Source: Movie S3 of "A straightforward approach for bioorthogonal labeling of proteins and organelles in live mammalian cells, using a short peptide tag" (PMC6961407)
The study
The authors test a 14-residue N-terminal tag (GCE-tag: HA epitope, GGSG linker, then one non-canonical amino acid, BCN-Lys, encoded by a TAG codon). A tetrazine-conjugated dye can react with BCN-Lys, so that a protein could carry a small dye rather than a bulky fluorescent protein. They try the tag on markers of several organelles.

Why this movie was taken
It is part of the live-recording tests. COS7 cells express the peroxisome marker GFP-SKL carrying the GCE-tag, grown with BCN-Lys and labeled with SiR-Tet; no other treatment is stated. Left panel: 488 channel, GFP. Middle: 640 channel, SiR dye. Right: not described in the caption, apparently the merge (GFP green, SiR red). The dye can also give non-specific signal; earlier work with this chemistry reported it in the nucleus. Each frame is a maximum projection of 30 z-slices, 5.3 s apart, for about 5 min. Scale bar 10 µm.

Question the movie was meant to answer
Where do the GFP and SiR signals appear in live cells, how do they compare, and how does each behave over time?

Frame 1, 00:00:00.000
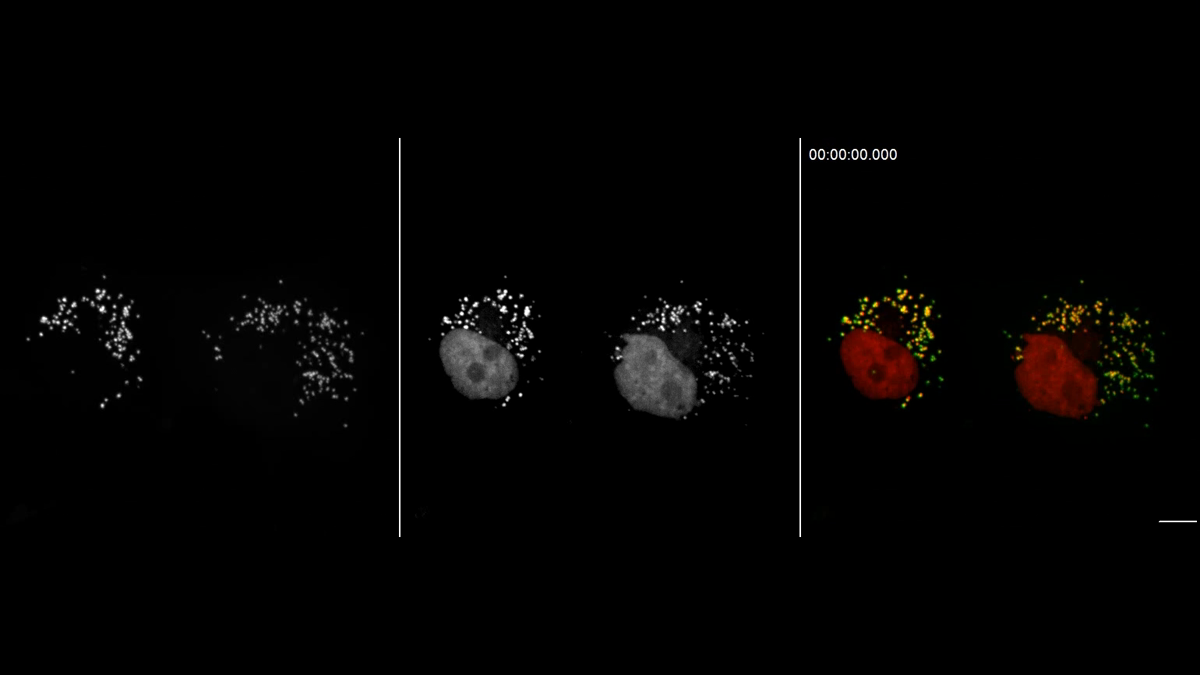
Two COS7 cells have imported a tagged GFP into their peroxisomes, small single-membrane organelles that break down fatty acids and hydrogen peroxide. From other work, PEX5 recognises the C-terminal SKL signal in the cytosol and carries folded proteins into the matrix [PMC9795577]. Only about 5% of peroxisomes make fast microtubule-based movements in cultured cells [PMC5888202], so most should jiggle. Here the ribosome must read through the TAG codon by inserting BCN-Lys, which SiR-Tet then labels, so the movie tests whether the dye reports the same protein as GFP and follows it in living cells.

At the start import looks efficient: GFP is concentrated in dozens of separate puncta around one side of each nucleus, with little cytosolic signal. Nearly all puncta also carry SiR, as expected if the dye is on GFP-SKL. The ratio varies, however, and several outer peroxisomes, especially in the right-hand cell, are GFP-rich, perhaps through uneven labeling, depth or movement between exposures.

SiR also fills both nuclei but is weaker in the nucleoli, while GFP is almost absent there, so this pool is not intact GFP-SKL. It is probably dye on BCN-Lys-charged tRNA, which earlier COS7 work blames for nuclear SiR background [PMC6162220]. A faint SiR haze beside each nucleus, also without GFP, is probably non-specific too. One frame cannot show dynamics.

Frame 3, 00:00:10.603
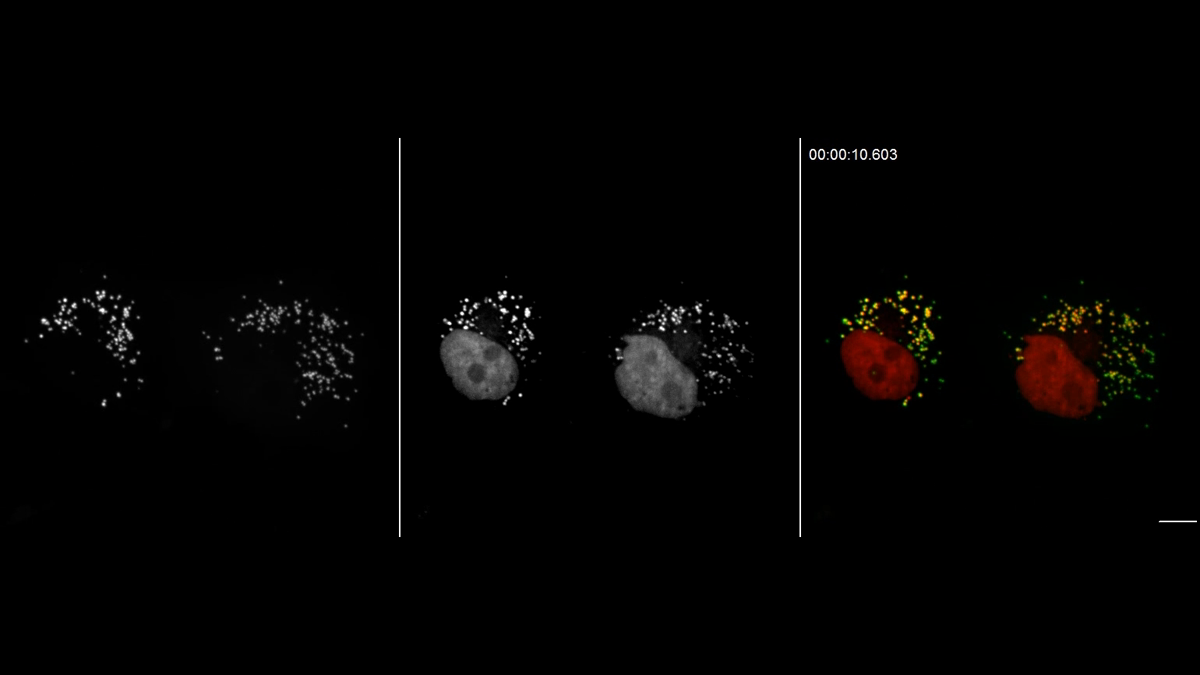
The peroxisomes are mostly holding position over these 10 s. Nearly all can be matched from one time point to the next, with shifts of about their own diameter or less, and small groups, such as the few below the left nucleus, change spacing only slightly. No long run is evident. This fits organelles confined by crowded cytoplasm or tethered to ER or cytoskeleton, though the movie does not show which. Where SiR is detectable, it shifts with GFP, so the dye appears to be carried by the same organelles rather than passing over them.

Several outer peroxisomes, including the uppermost one in the right cell and the outermost one in the left, lose most of their SiR, and their GFP dims too, by about 15–30%. A loss shared by separate organelles in both cells and touching both labels is easier to explain by a small depth shift than by dye bleaching, protein loss or a change in labeling, though three time points cannot settle it. The nuclear SiR barely changes and still spares nucleoli, suggesting a large, stable pool separate from the peroxisomal one.

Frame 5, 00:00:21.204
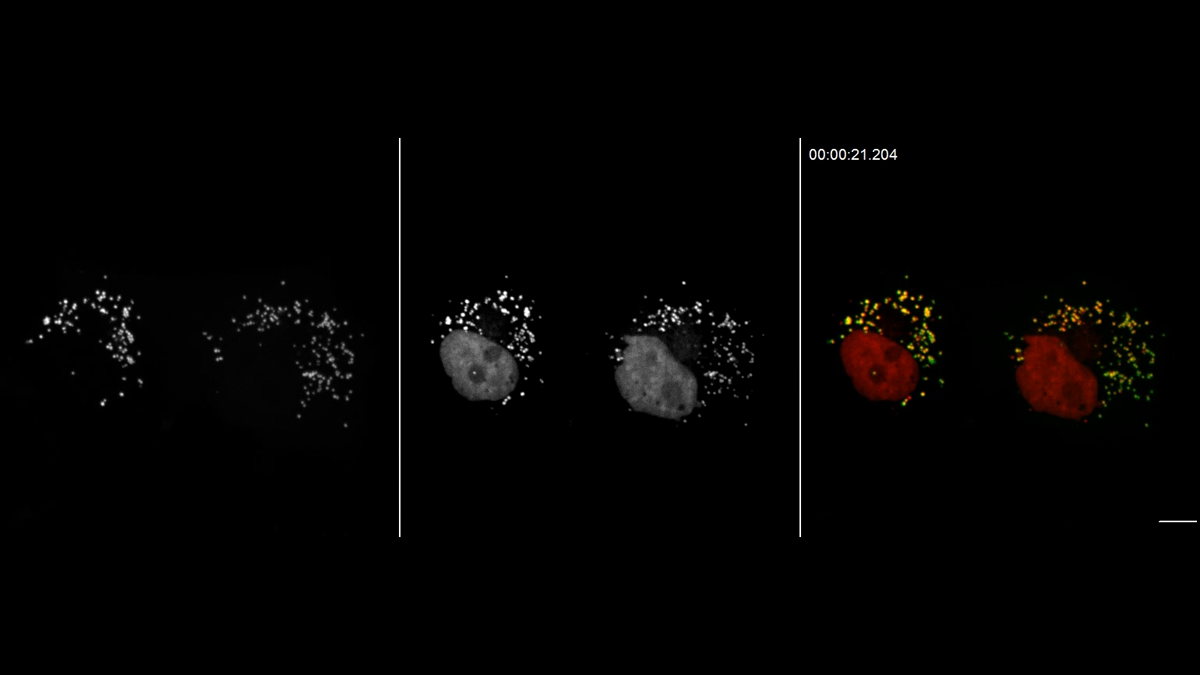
The peroxisomes at the cell edges regain the SiR signal they had lost. The uppermost one in the right cell, dim in SiR at 10.6 s, is bright within one 5.3 s step and stays bright, as do the outermost one in the left cell and several others. Bleached dye would not return together in separate organelles of two cells, and importing newly labeled protein should take far longer. GFP brightens modestly in several of the same peroxisomes, so a small focus shift that affects SiR more is likeliest, with these peroxisomes probably lying in the thin periphery at the edge of the sampled depth.

A punctum over the left cell's nucleolus supports this: its GFP was already there, and SiR now appears strongly with it. It is probably a peroxisome above or below the nucleus, superimposed by projection.

Most peroxisomes still only jiggle; the outermost one in the left cell shifts about 1 µm inward in both channels, consistent with shared cargo. Nuclear SiR is essentially unchanged.

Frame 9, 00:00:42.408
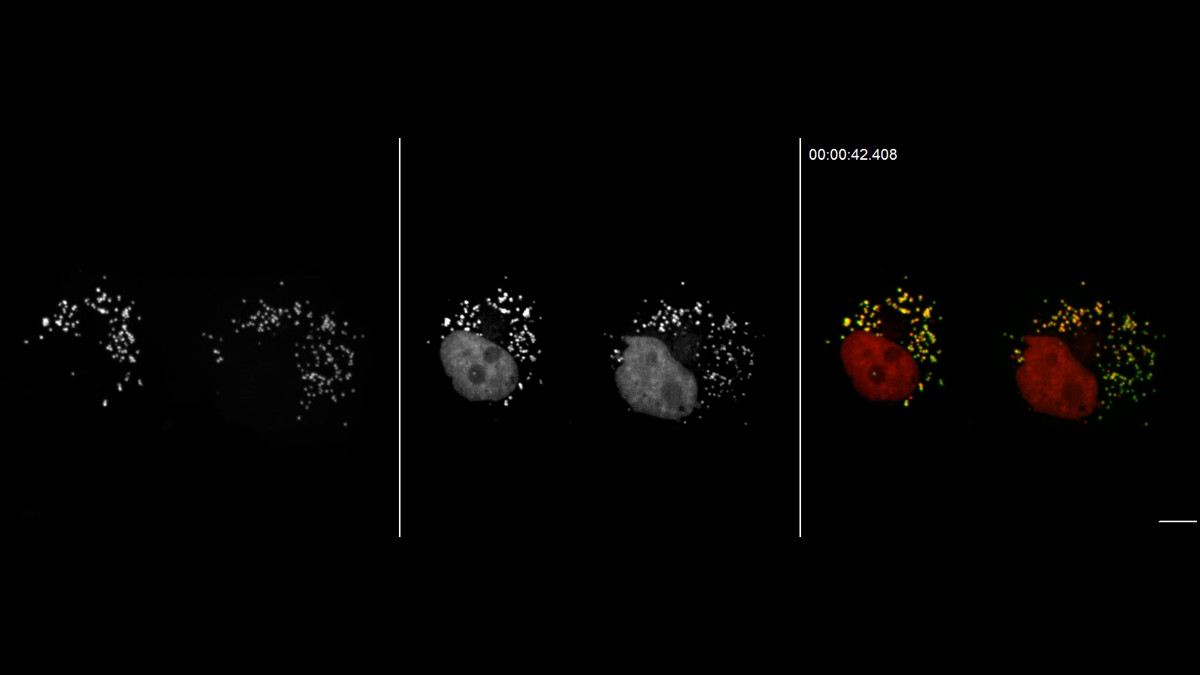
The peroxisomes remain mostly confined for another 21 s, but three make directed moves of 1.5–2 µm. In the right cell, an outer one slides about 2 µm inward by 0:32, and another then leaves a peroxisome cluster on the side away from the nucleus and runs outward about 2.2 µm in two steps, drawn out into a streak as it goes. In the left cell, one beside the lower edge of the nucleus, nearly still until about 0:32, shifts 1.5–2 µm toward the main group while its neighbours barely move. These average about 0.15–0.2 µm/s, compatible with short motor-driven runs on microtubules, though pulling by a moving ER contact is possible.

SiR travels with GFP in all three and sits slightly ahead along the path, as expected for cargo in the same organelle if SiR is recorded just after GFP.

A few SiR puncta at the nuclear margins persist without visible GFP, so SiR spots alone do not identify peroxisomes; these may be dye held in endosomes or lysosomes. Nuclear SiR is unchanged, and peroxisomal SiR shows no steady fading.

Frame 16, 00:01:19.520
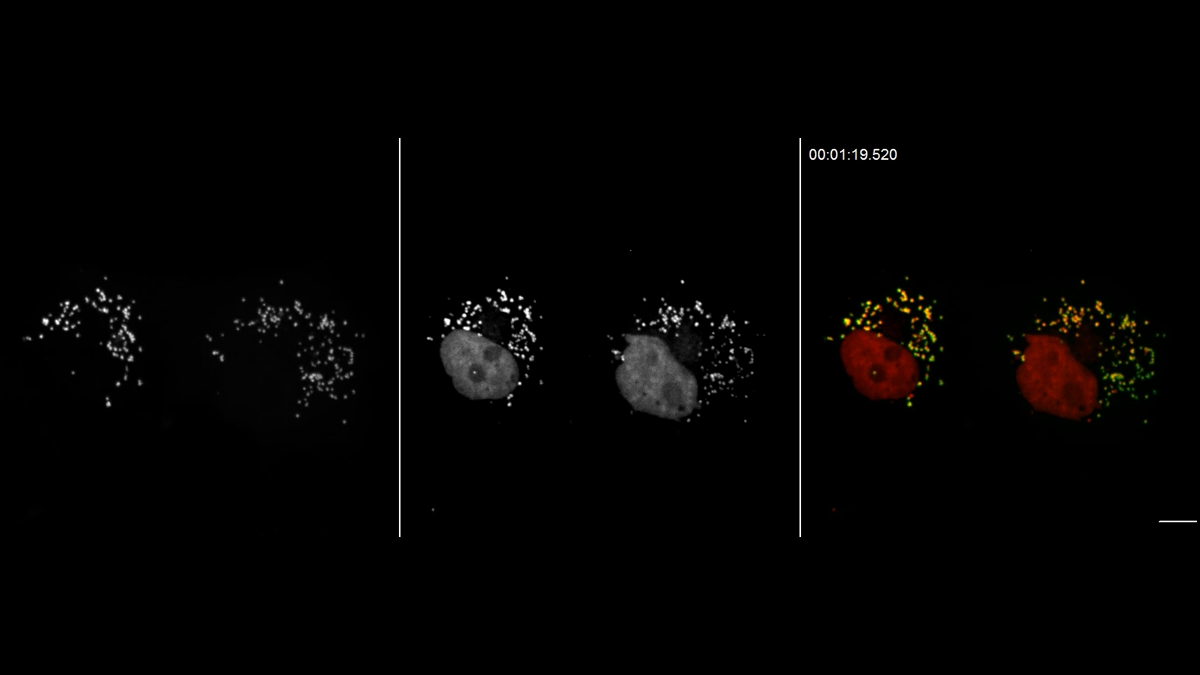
The peroxisomes stay mostly confined for another 37 s, but the one that ran out of the right cell's cluster turns round. It goes about 0.9 µm farther outward by 0:48, then travels about 2.5 µm back inward over the next three steps. SiR leads GFP in the new direction as it did in the old, so both labels ride on one organelle. A switch between kinesin and dynein on the same track is plausible, though no track is labeled. The left cell's runner also covers about another micron before it stops beside the nucleus, where it stays within a fraction of a micron for most of the interval. In the last step the leftmost peroxisome of the left cell swings about 1.4 µm toward the nucleus.

In the right cell's outer group, several peroxisomes tighten the hook-shaped row they already formed. They may share a microtubule or ER strand, though neither is labeled.

Neither signal fades progressively, and nuclear SiR keeps its nucleolus-sparing pattern. A few faint SiR specks without GFP appear well away from both cells, probably dye aggregates, another reason not to treat every SiR spot as tagged protein.

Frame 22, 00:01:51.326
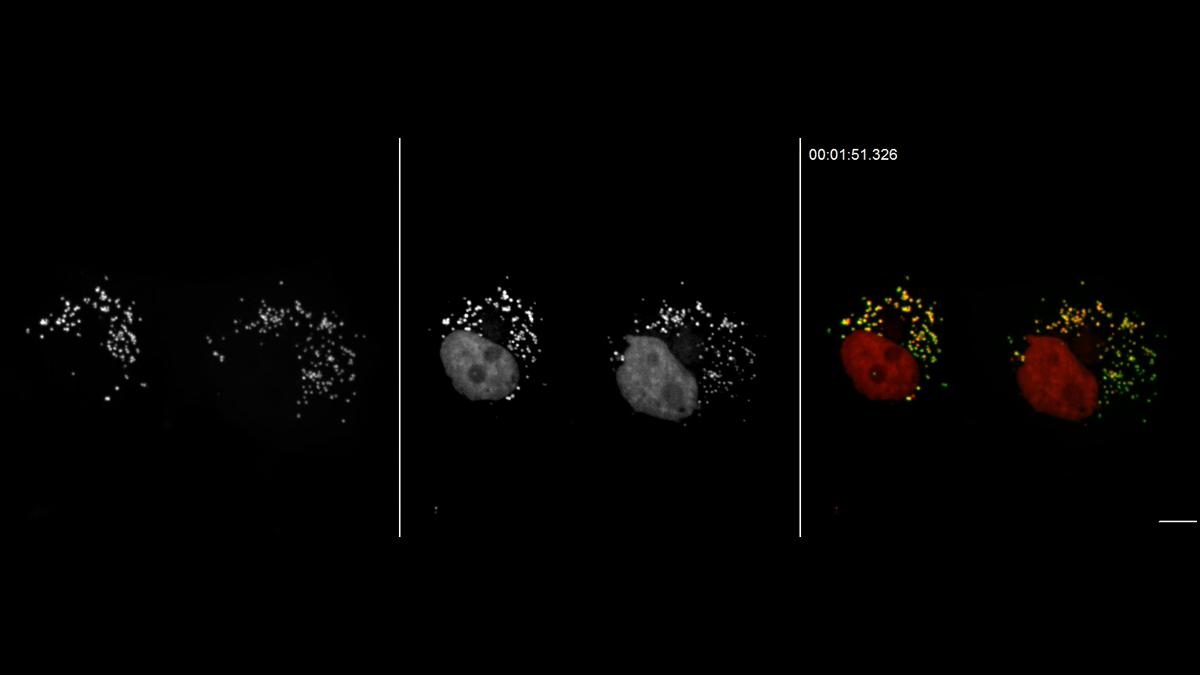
The left cell's leftmost peroxisome makes the clearest move here. After its inward swing it changes direction and travels about 1.8 µm along the cell edge in two steps, stopping by 1:30. SiR sits ahead of GFP along the path midway, again as expected for shared cargo recorded GFP first. Motor-driven movement with a turn or change of track is plausible.

The other peroxisomes mostly jiggle. Below the left nucleus, two neighbours draw together, the lower one moving up by about 1.5 µm over roughly 20 s until they can no longer be told apart, while a third creeps about 1 µm toward them. A shared ER or cytoskeletal attachment is possible. Touching need not mean fusion, since peroxisomes, unlike mitochondria, are reported not to fuse [PMC7041636]. Farther out, a GFP-rich peroxisome stays still until about 1:41, then shifts about 1.2 µm outward in one step and pauses.

The punctum over the left nucleolus and the outer peroxisomes of both cells lose SiR together while GFP and nuclear SiR hold. That shared timing fits another small focus shift better than bleaching, though this dip has not yet reversed.

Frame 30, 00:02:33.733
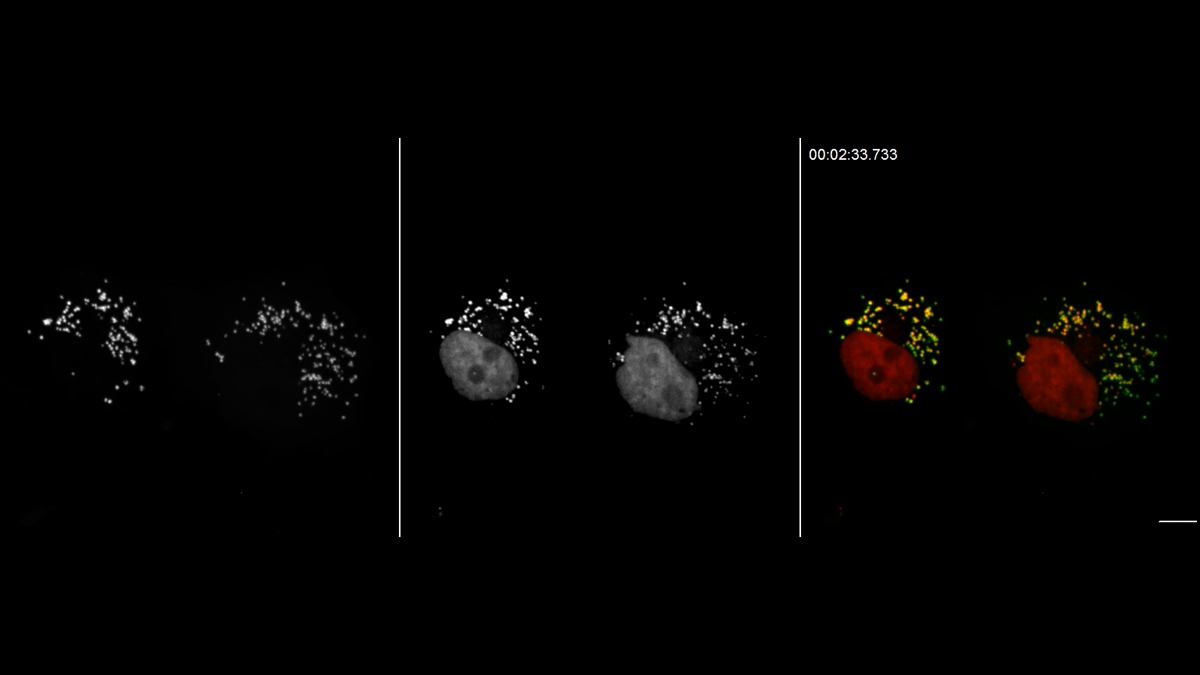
The peroxisomes spend another 42 s mostly confined, and the touching pair at the lower edge of the left nucleus comes apart. The two cannot be separated until about 2:07, then resolve again and end as distinct spots about 1.2 µm apart by 2:33. Both carry GFP and SiR throughout, so this was contact or shared tethering without lasting fusion, though brief membrane contact is not excluded. An SiR spot without GFP stays beside them. The denser group beside the same nucleus also reshuffles by about a micron or less, with some neighbours forming short lines or an arc, perhaps along an unlabeled microtubule or ER strand.

The outlying peroxisome that stepped outward earlier ends within about 1 µm of that spot. Its SiR sinks to almost nothing around 2:12–2:28 and is clearer again at 2:33. The right cell's uppermost peroxisome, the left cell's leftmost one and the punctum over the left nucleolus fall and return at the same time. Such a shared, reversible dip across two cells again favours a focus change over bleaching.

Nuclear SiR and the shared movement of both signals are otherwise unchanged.

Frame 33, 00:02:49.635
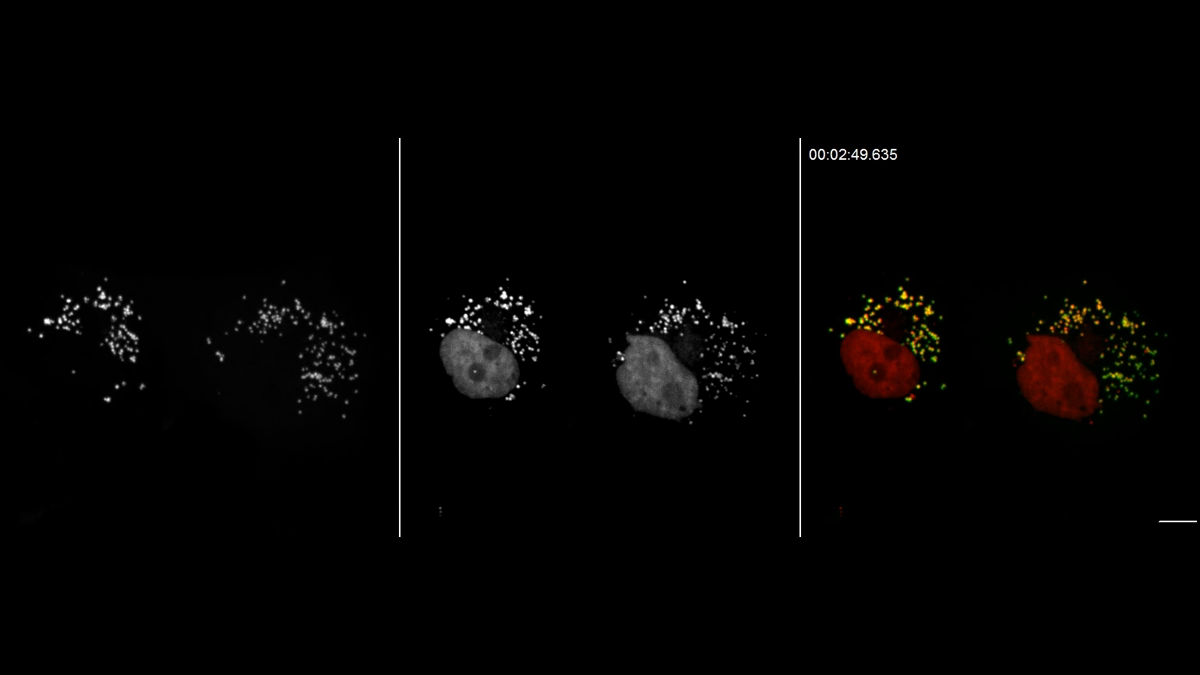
The peroxisomes stay confined over these 16 s: individual organelles can be followed through every step with shifts of well under a micron, and none makes a clear run. At the lower edge of the left nucleus, two neighbours close their gap by only about half a micron, and the outlying peroxisome holds near its earlier stopping point. This is compatible with tethering or crowding between motor-driven moves.

The punctum over the left nucleolus stays in place while its SiR strengthens by 2:44–2:49. That recovery further weakens bleaching as the explanation for its earlier dimming; a small focus shift remains likelier than new cargo import.

Beside the clustered peroxisomes under the left nucleus, one SiR spot persists without clear GFP. Remaining so close without acquiring GFP, it is probably a separate dye-containing compartment, perhaps a lysosome, though its identity is untested. Nuclear SiR remains stable and nucleolus-sparing, still showing no visible exchange with peroxisomes.

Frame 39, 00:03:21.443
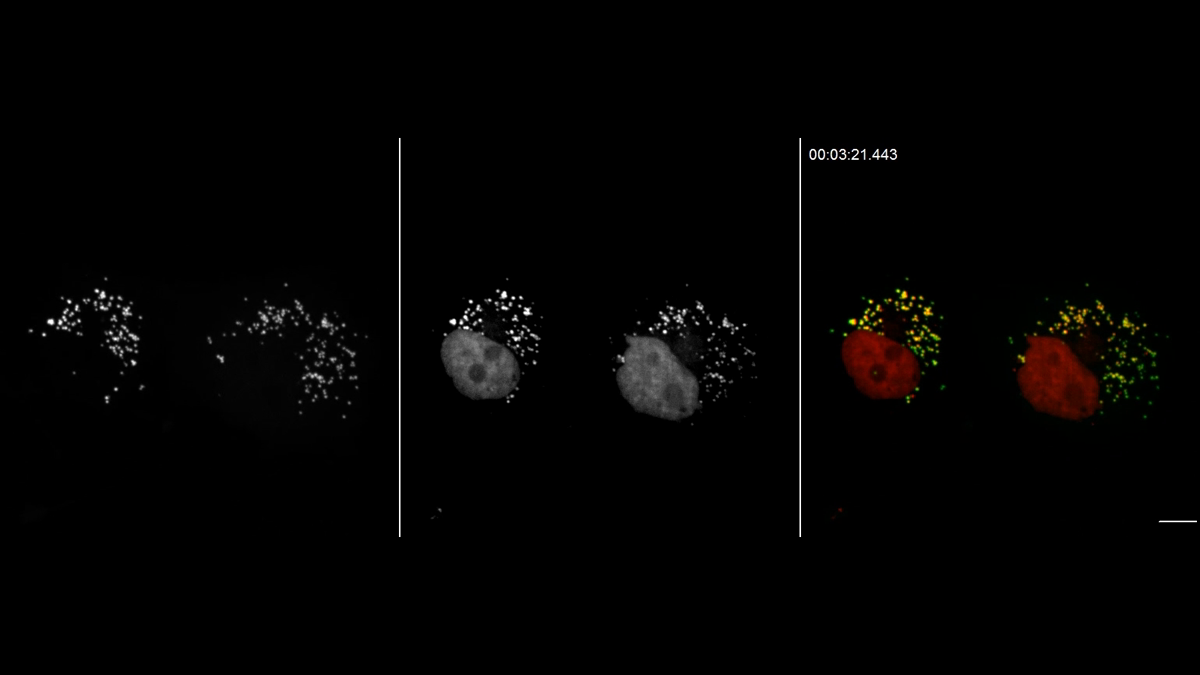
The peroxisomes remain mostly confined for another 32 s, but the SiR-weak state of the outer ones returns. By 3:21 the uppermost peroxisome in the right cell and the outlying one beside the left nucleus have lost much of their SiR while keeping most of their GFP, and the leftmost one in the left cell looks GFP-rich. The punctum over the left nucleolus fades on the same schedule, from 2:55 onward. Nuclear SiR hardly changes, so the dye has not faded everywhere. These organelles may lie at one edge of the sampled depth, where a small focus shift would dim them together. Bleaching cannot be excluded unless they recover again.

At the lower edge of the left nucleus, the two clustered peroxisomes touch again, then loosen into separate spots about 1 µm apart, supporting reversible contact over fusion. The SiR-only spot passes close to one of them around 3:16 but is again clearly apart, and without GFP, by 3:21. It has kept its dye and never gained GFP, so it still looks like a separate compartment or aggregate rather than a peroxisome caught between exposures.

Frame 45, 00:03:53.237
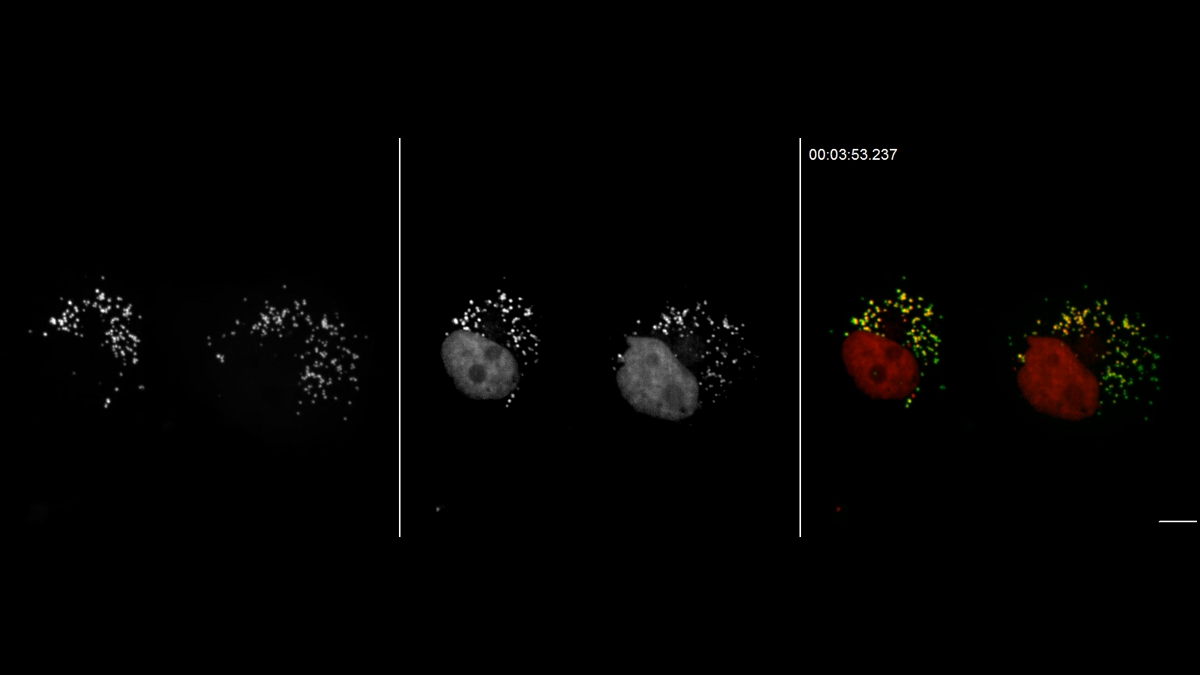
The peroxisomes remain largely confined, and the group at the lower edge of the left nucleus opens into a row. Its two lowest members, both with GFP and SiR, stay about 1 µm apart until roughly 3:43, then separate to about 1.5 µm as the lowest moves outward. By 3:53 they form an evenly spaced row with the SiR-only spot and the GFP-positive peroxisome at the nuclear margin. Separation without visible merging again supports contact rather than fusion, perhaps along a shared microtubule or ER strand. The SiR-only spot keeps its place within about half a micron for most of this stretch and does not gain GFP.

The outer peroxisomes do not recover SiR yet: it is almost gone from the right cell's uppermost one, the left cell's leftmost one and the outlying one beside the left nucleus. GFP dims as well in some of them, by about 40% in the leftmost one and in the spot over the left nucleolus. Dimming of both labels favours a lasting depth shift, although bleaching of the dye cannot be excluded without a recovery. Nuclear SiR remains nearly stable and nucleolus-sparing.

